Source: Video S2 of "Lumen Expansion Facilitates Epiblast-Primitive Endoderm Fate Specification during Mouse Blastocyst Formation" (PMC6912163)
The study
The authors image living and fixed mouse pre-implantation embryos around the time the fluid-filled cavity (lumen) of the blastocyst forms. They ask how fluid first accumulates between cells, and whether the lumen has any bearing on cell fate and cell position in the inner cell mass.

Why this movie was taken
It gives a close, fast view of actin in an untreated wild-type embryo at E3.0 (about 84 h after hCG injection), just before cell membranes are measurably separated by fluid. The embryo expresses Lifeact-GFP, which labels filamentous actin (shown in grey; brighter means more signal). There is a single panel, a maximum-intensity projection of a confocal z stack (Airyscan fast mode), so structures at different depths are overlaid. Frames are 10 s apart; the printed clock runs from 0 to 590 s. Scale bar 5 µm. Individual cells are not labelled in the movie.

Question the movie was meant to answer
What actin-marked structures are present in and between the cells at this stage, and how, if at all, do they change over about ten minutes?

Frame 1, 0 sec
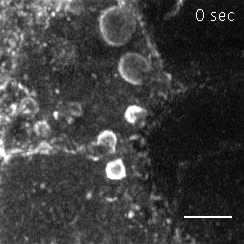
The embryo is approaching cavitation. Outer cells are becoming a sealed, polarised trophectoderm around inner cells; from other work, they pump sodium basolaterally, water follows, and tight junctions retain the fluid between cells. Fluid could also be delivered by exocytosis of vesicles or vacuoles, or could first pool in tiny pockets that pry contacts apart. Filamentous actin underlies each cortex, and can also coat large vesicles, where with myosin it may stabilise them or squeeze out their contents. Ten minutes at 10 s intervals should test whether such structures persist, move, fuse or empty.

At present the cells already hold several hollow, actin-coated compartments. Two large ones, roughly 3–4 µm across, carry thin coats, while several of about 2 µm near the cell contact have much denser ones, so actin coating varies and does not simply scale with size. Actin also lines a cell–cell contact in uneven patches, ending at a bright spot that is probably a multicellular junction. One hooded compartment sits against this contact with its coat incomplete on the facing side, which could mean fusion with the membrane, a pocket between cells, or an uneven coat. Projected depth and the lack of a membrane or fluid marker leave these possibilities open.

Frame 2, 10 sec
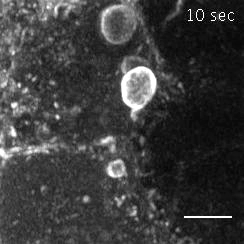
Actin coats turn over within a single 10 s step, so the compartments are much more dynamic than their tidy rings suggested. A densely coated compartment about 3.6 by 4.5 µm now overlaps the second large one, whose thin coat still shows beside it. Osmotic swelling of the 2 µm compartment that lay just below is unlikely this fast; more probably actin was recruited onto a large vacuole previously invisible without a coat, though fusion or movement into the imaged depth remains possible. The short tail beneath it, where the small compartment was, could be that compartment's remnant or a neck.

Meanwhile the hooded compartment has lost its hollow, leaving a bright bar with a short arm at the contact, as expected if it emptied there, although coat disassembly could look similar. The dense one below keeps its lumen but its coat thins. In other secretory cells, actin coats form within seconds of exocytic fusion and help expel contents; here that is a guess.

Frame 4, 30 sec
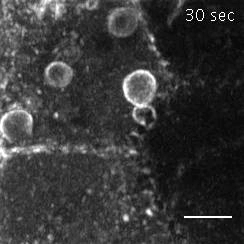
Actin-coated compartments now look like short-lived events with a repeated course: a coat appears at full size within one or two 10 s steps, then the compartment shrinks and the coat fades. Three compartments of about 2.4–3.2 µm become clearly coated in the last step, too fast for gradual swelling, so actin probably assembled on vacuoles already there. The one farthest inside its cell supports this, because a faint, incomplete arc of about the same size was already present at 20 s. Another lies against the cell–cell contact near the bright junction with its contact-facing side poorly coated, as the hooded one was.

The older compartments decline more gradually. The uppermost shrinks from about 3.6 × 4.1 to 3.1 µm, perhaps half its volume if roughly spheroidal, and the dense one rounds up as it shrinks and its coat thins. That fits contents being expelled, perhaps by actomyosin squeezing, though movement out of the imaged depth could mimic it. The small compartment below the contact loses its coat piecemeal and vanishes. The tail under the dense compartment disappeared before the new neighbour's coat formed, so it was not a lasting neck.

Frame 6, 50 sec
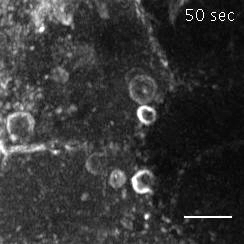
The compartments now show that actin coats build up as well as decay. The small one below the dense compartment had a patchy coat at 30 s; its coat thickens into a bright, nearly continuous ring while it shrinks from about 2.4 to 1.9 µm. Coat build-up during shrinkage fits actin, perhaps with myosin, squeezing out contents, though the same actin packed onto less membrane would also brighten. This refines my earlier sequence: shrinkage can begin before the coat fades.

Older compartments finish their course. The uppermost fades and disappears, the one farther inside its cell collapses to a filled spot under 2 µm, and the formerly dense one shrinks to about 2.8 µm with a thin coat.

The cell below the contact, left without a coated compartment at 30 s after its first one vanished, now coats at least three. One appears by 40 s and thickens as an open ring, its gap facing the dimmer neighbouring region. If a cell border lies there, that gap could mark an opening into intercellular space, but a membrane marker would be needed to tell.

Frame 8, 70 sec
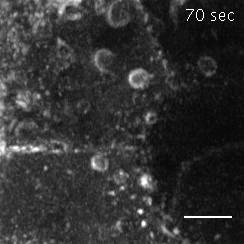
Several compartments now shrink toward one fixed side, which strengthens the case that they empty through an attachment there. The open ring in the lower cell collapses from about 2.4 µm to a bright clump near 1.5 µm: its coated wall advances toward the gap while the gap side, facing the dimmer region, stays put. The small bright ring above behaves alike, shrinking from 1.9 to 1.2 µm as its coat fades. In secretory cells, coats are typically sparse at the fusion site, and actomyosin pushes contents toward it; myosin and release are not visible here.

The faint partial ring below the contact first gains actin opposite its gap, then contracts to 1.8 µm with a nearly closed coat. The formerly dense compartment has probably vanished, while its faint overlapping neighbour gained a thick coat; one compartment moving and shrinking is less likely.

New coats appear in the upper cell and beyond its oblique contact, so a third cell probably participates. A small hollow within the horizontal contact could be a fluid pocket or merely patchy actin.

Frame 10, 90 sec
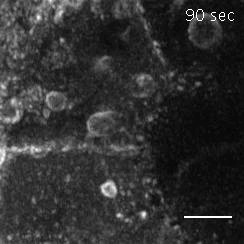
The cells keep emptying old compartments while coating new ones, so the activity persists although each coat lasts only tens of seconds. The lower cell's compartment just beneath the contact collapses from 1.8 µm to a filled spot in 10 s, then vanishes. A new, densely coated one deeper in that cell appears at 2 µm and shrinks to about 1.6 µm, its outline turning angular, as if under uneven actomyosin tension (myosin is not labelled).

The upper cell's dense compartment collapses toward its short actin spur facing the oblique contact; a 2.4 µm ring then surrounds its remnant. That is probably a neighbouring vacuole newly coated, perhaps fused to the first, though re-expansion is possible. Another large compartment above the horizontal contact is coated mainly opposite its poorly marked side.

A new 3.5 µm ring beyond the oblique contact strengthens the case for a third participating cell. The hollow within the horizontal contact did not persist, which argues against a stable fluid pocket there.

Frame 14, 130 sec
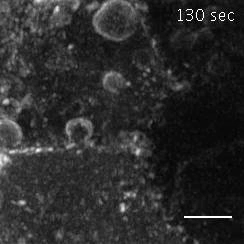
The upper cell keeps renewing its actin-coated compartments, and one now shows the clearest link yet to a cell contact. A 2.7 µm compartment acquires a thick coat in a single 10 s step, forming a hood whose open side meets the horizontal contact. This omega-like profile is what a vacuole fused with the membrane would show, with actin excluded from the opening, though projection leaves a pore unproven. Another beside the bright junction gains coat more gradually.

Directional collapse recurs: the elongated compartment above the contact shrinks from about 3 to 1.5 µm over 30 s as its coated wall advances toward the poorly coated side, then disappears. That favours squeezing toward an attachment, though not necessarily at this contact. The compartment beside the oblique contact shrinks more gradually as its coat fades, from about 3.1 µm at 100 s to 2.6 µm at 120 s and a faint 2 µm outline now. Its better-coated wall, facing away from that contact, advances while the contact-facing side barely moves, so the oblique contact may be a release site too.

A 4.5 µm coat, the largest so far, also appears in one step, again suggesting actin assembly on a pre-existing vacuole. The lower cell's last dense ring collapses, leaving only puncta there for now.

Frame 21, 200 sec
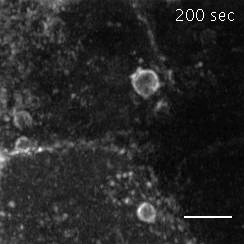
The hooded compartment now completes its course at the cell–cell contact, the strongest evidence so far that the upper cell empties vacuoles there. Its coat thickens to peak brightness by 140 s and nearly closes in projection, while its width barely changes. It then shrinks to about 1.9 µm by 160 s, to a filled patch on the contact by 180 s, and is gone by 190 s. Actin build-up before contraction fits actomyosin squeezing contents into the intercellular space, where fluid could accumulate, although release is not labelled. A second hood, seated on the same contact near the bright junction, has followed and is already down to about 1.5 µm, so this contact is probably used repeatedly.

Elsewhere the 4.5 µm compartment fades and shrinks within 30 s. A 2.7 µm one near the oblique contact gains a dense, angular coat in a single step, amid puncta left where an earlier neighbour collapsed. The lower cell, with no clearly coated compartment since its last one collapsed about 80 s earlier, resumes with a 2 µm ring by 190 s. Its activity therefore comes in bouts, while the upper cell keeps coating vacuoles throughout.

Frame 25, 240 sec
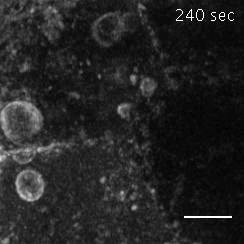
Cells on both sides of the horizontal contact now appear to use it, so vacuole contents could enter the intercellular space from either neighbour. The upper cell's second hood, about 1.5 µm wide, flattens against the contact with little further narrowing and leaves only a slight bump by 220 s, as if its membrane were joining the surface. At 240 s the lower cell abruptly forms a mirror-image hood, about 2.4 µm wide and open toward nearly the same stretch of contact. Fluid pushing out from the contact could look similar, and neither a pore nor release is labelled.

Large coats again appear in one step: about 4.3 µm in the upper cell at 230 s, where only a faint, smaller outline had been, and about 3 µm in the lower cell at 240 s. Pre-existing vacuoles acquiring actin remain the likeliest explanation.

Emptying speed varies. The lower cell's 2 µm ring collapses to a bright spot in 10 s, whereas the one near the oblique contact shrinks steadily from 2.7 to 1.7 µm over 40 s as its coat fades.

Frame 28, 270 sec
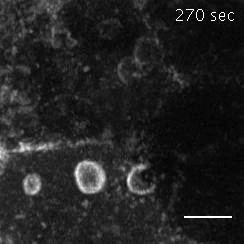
The lower cell now runs the course seen earlier in its upper neighbour, so both cells probably empty vacuoles into the shared intercellular space. Its hood on the horizontal contact thickens by 250 s at constant width, contracts from 2.3 to 1.7 µm by 260 s, and is only actin patches on the contact by 270 s. A second hood, adjacent on that contact, appears by 250 s and flattens within 10 s while keeping most of its width, as if its membrane were merging with the surface; a collapsing fluid pocket could look similar.

Coat assembly is now caught midway: a faint, incomplete ring at 260 s becomes dense and continuous by 270 s at about 3 µm throughout. This strongly supports actin recruitment onto an existing vacuole. The older 3 µm ring thickens, then shrinks concentrically to about 2 µm, so any attachment may lie along the viewing axis. At the lower cell's edge, a new open ring again gaps toward the dimmer region. Meanwhile the upper cell's 4.3 µm compartment shrinks, fades and disappears.

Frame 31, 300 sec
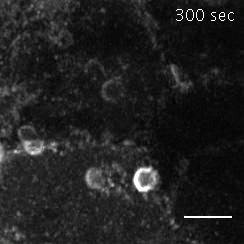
The lower cell's open ring now separates actin build-up from contraction especially cleanly. Its coat brightens sharply at about 3.2 µm until 290 s, while thin actin extends across the gap; only then does it contract to 2.6 µm. The thick wall advances while the gap side stays put, as expected if actomyosin pushes contents toward an attachment there, though myosin and a pore remain unseen.

The neighbouring 3 µm compartment holds its size to 280 s, then shrinks to about 2.1 µm as its coat dims. It collapses toward the side facing the open ring, so a coat that looks closed in projection can still hide an attachment. The small ring fades into a filled spot and vanishes.

Actin along the horizontal contact breaks into patches, and a bowl about 2 µm wide appears astride it, with a thin ring above in the upper cell. These could be vacuoles meeting the contact, or released fluid prying it open.

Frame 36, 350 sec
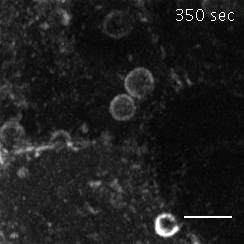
Contact actin recovers after each event, so any fluid released does not leave a lasting pocket in this stretch. The bowl and the thin ring above it flatten into patches within 10 s, and by 320 s a more continuous actin line runs there. This weakens the idea of a growing pocket prying the contact open, though fluid may spread along it. The upper cell keeps using this border: a large dome near the bright junction holds its size, then contracts toward the contact, and a new 2.1 µm hood forms nearby at 350 s.

At the lower cell's edge, the open ring contracts from 2.6 to about 1.8 µm, dims and vanishes. A distinct 3 µm compartment further along gains a dense coat in one step, gapped toward the same dim region, then shrinks to 2.5 µm. This cell therefore probably empties at more than one site.

The upper cell abruptly coats two touching vacuoles of 2.6 and 3 µm; they remain separate, so coating does not require their merger.

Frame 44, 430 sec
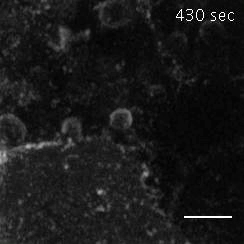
Neighbouring cells now coat large vacuoles on opposite sides of the same stretch of horizontal contact, almost together. The lower cell's coat, fully about 3.2 µm across, appears in one step by 390 s. The upper cell's follows in one step by 400 s, as a 3.4 µm hood open to the contact. The hood keeps its seat while narrowing to about 2 µm by 430 s, whereas the lower compartment shrinks to 2.5 µm and is gone. This supports discharge from both sides, though the lower coat looks closed and so shows no attachment. No lasting pocket is visible between them.

The two touching vacuoles behave independently: the smaller is a faint remnant by 380 s, while a dense 3 µm ring, probably a newly coated third vacuole, overlaps the larger one's remnant. It shrinks to 1.8 µm by 420 s, then vanishes.

Near the dim region, the lower cell empties its open ring and a second, spouted one by 400 s. By 430 s it retains mainly puncta, another lull between bouts, while the upper cell coats more vacuoles.

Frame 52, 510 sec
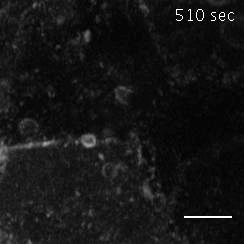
The three cells keep coating and emptying vacuoles, and in this bout two neighbours with very different coats shrink at a similar pace. Deep in the lower cell, a very dense coat that was absent at 440 s surrounds a compartment of about 3.1 µm by 450 s. This compartment keeps its size to 460 s, shrinks nearly concentrically to about 2.4 µm by 480 s, then dims, leaving a faint remnant under 2 µm by 500 s. A barely coated neighbour shrinks from roughly 2.5 µm at 460 s to a filled spot of about 1.4 µm by 480 s and then vanishes. If spherical, each loses about 8–9 fL in those 20 s, so coat density alone does not set emptying speed; opening size may limit outflow. The faint outline is hard to size, and depth also affects apparent brightness.

The lower cell forms another cup at the horizontal contact, about 1.9 µm wide at 500 s. It contracts to a brighter 1.5 µm ring by 510 s. That fits discharge there, but the ring is centred on the contact line, so a small fluid pocket closing between the cells could look the same.

The upper cell's hood disappears by 450 s without leaving a lasting pocket. Beyond the oblique contact, the third cell's compartment gains actin, then shrinks and vanishes by 480 s, strengthening the case that all three share this cycle.

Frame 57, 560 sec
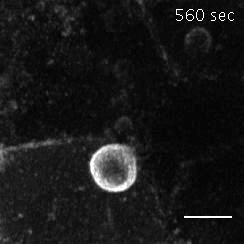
The lower cell now coats the largest compartment of the movie, again separating actin recruitment from contraction. Only a faint arc lies in that region at 540 s; a complete ring of about 4.9 µm is present at 550 s, and by 560 s its coat is far brighter at nearly the same size. A sphere this wide would hold about 60 fL, over four times a 3 µm vacuole, so a vacuole formed beforehand is likelier than swelling within 10 s. Its coat is weakest toward the junction of the two contacts, a possible attachment site, but it has not yet contracted.

The small ring on the contact condenses to a patch by 520 s and is gone by 540 s. Just above, the upper cell coats a 2.7 µm hood in one step; its far wall then advances toward the contact-facing gap, leaving a faint 1.8 µm remnant. Another upper-cell compartment gains a thin coat by 520 s at about 4.2 µm, shrinks to about 3.3 µm by 550 s, roughly half its volume if spherical, and is only a trace by 560 s. Even thinly coated vacuoles may therefore empty, though movement out of depth could mimic this. The third cell begins another open ring.

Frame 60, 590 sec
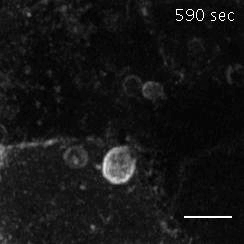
The lower cell is now emptying its largest vacuole, and contraction again follows the peak of the actin coat. The compartment shrinks slowly from 4.9 to about 4.5 µm by 580 s, then abruptly to 3.4 × 4.0 µm by 590 s, losing roughly half its remaining volume in 10 s if spheroidal. Its coat dims as a notch becomes clear toward the junction of the two contacts; the opposite wall advances while the notch side barely moves. That supports an attachment there and fits actomyosin pushing contents out, possibly faster as a pore widens, though myosin, pore and release remain unlabelled.

The third cell's open ring shrinks from 2.8 µm to a faint 1.7 µm outline, its coated wall moving toward its gap. Meanwhile the lower cell coats a 2.5 µm compartment under the horizontal contact in one step, and the upper and third cells form new rings. The cycle thus continues at the movie's end without a lasting pocket visible between these cells, so any expelled fluid probably spreads or is still too little to separate them.

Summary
Shortly before cavitation, the cells of this embryo repeatedly wrap large compartments, probably fluid-filled vacuoles, in filamentous actin and then shrink them. Most coats appear within 10 s at full size, on compartments of about 2–5 µm (0–10, 130, 550 s); a few are caught half-built at nearly full size (20–30, 260–270 s). Actin therefore probably assembles on vacuoles formed beforehand, although uncoated vacuoles cannot be seen here. In other secretory tissue the fusion pore opens before actin arrives (PMC4686765), so a new coat may mark a vacuole that has just fused. Several of the best-followed ones gain actin first and contract afterwards, usually within tens of seconds. The upper cell's hood on the horizontal contact thickens by 140 s, contracts, and is gone by 190 s; the lower cell repeats this on the same contact at 240–270 s. Coated walls advance toward poorly coated sides, as at 70 s and in the largest vacuole at 580–590 s. This fits actomyosin squeezing contents into intercellular space, where, from other work, ion-driven water flow also brings fluid (PMC3162003). Thinly coated compartments also shrink as they fade (100–130, 520–550 s). All three cells probably participate until 590 s, the lower one with a lull of about 80 s, and no lasting pocket forms along the visible contacts.

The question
The movie answers the structural question clearly. Actin marks cell–cell contacts, puncta, and many hollow compartments, either closed rings inside cells or hoods on contacts (0, 240, 350 s). Within ten minutes these compartments repeatedly gain coats, shrink and disappear, while the main contacts persist. Overall signal falls to about 40%, probably by bleaching; that is too slow to explain coats lost within 10–50 s, but coat brightness cannot be compared between early and late events. Whether the compartments secrete fluid is answered only partly. Hoods contracting onto the horizontal contact (130–190, 240–270, 400–450 s) and directional collapse (60–70, 100–130, 570–590 s) support exocytosis. However, no membrane, cargo, myosin or fusion pore is labelled, and projection overlays depths, so coat loss, movement out of depth or collapsing intercellular pockets could mimic some events. The movie cannot show that this activity builds the lumen.

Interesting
1. Actin build-up precedes contraction in several compartments (130–150, 280–300, 550–590 s). The delay could reflect myosin recruitment, which follows actin by about 25 s on fly salivary vesicles (PMC4686765), or gradual pore widening. The order is clear in these compartments, though others shrink from their first frames; the cause is a guess. Imaging myosin II and a membrane marker together, with acute myosin inhibition, would test it.

2. Both neighbours use the same horizontal contact repeatedly, nearly together at 390–430 s. The contact may carry docking machinery, or one release may trigger the next. Reuse is fairly secure, coupling is not. Event positions and times could be compared with randomised ones, then rechecked after perturbing exocyst or calcium signalling.

3. Coat density does not predict emptying speed: a densely coated compartment and a barely coated neighbour each lose roughly 8–9 fL over the same 20 s (460–480 s, if spherical), and a thin-coated 4.2 µm one loses about half its volume in 30 s (520–550 s). Cell pressure and pore size may set the outflow, with actin guiding the collapse. Confidence is moderate, because depth affects brightness and faint outlines are hard to size. Volumetric imaging with extracellular dye, which enters fused compartments, would separate fusion from uncoating.

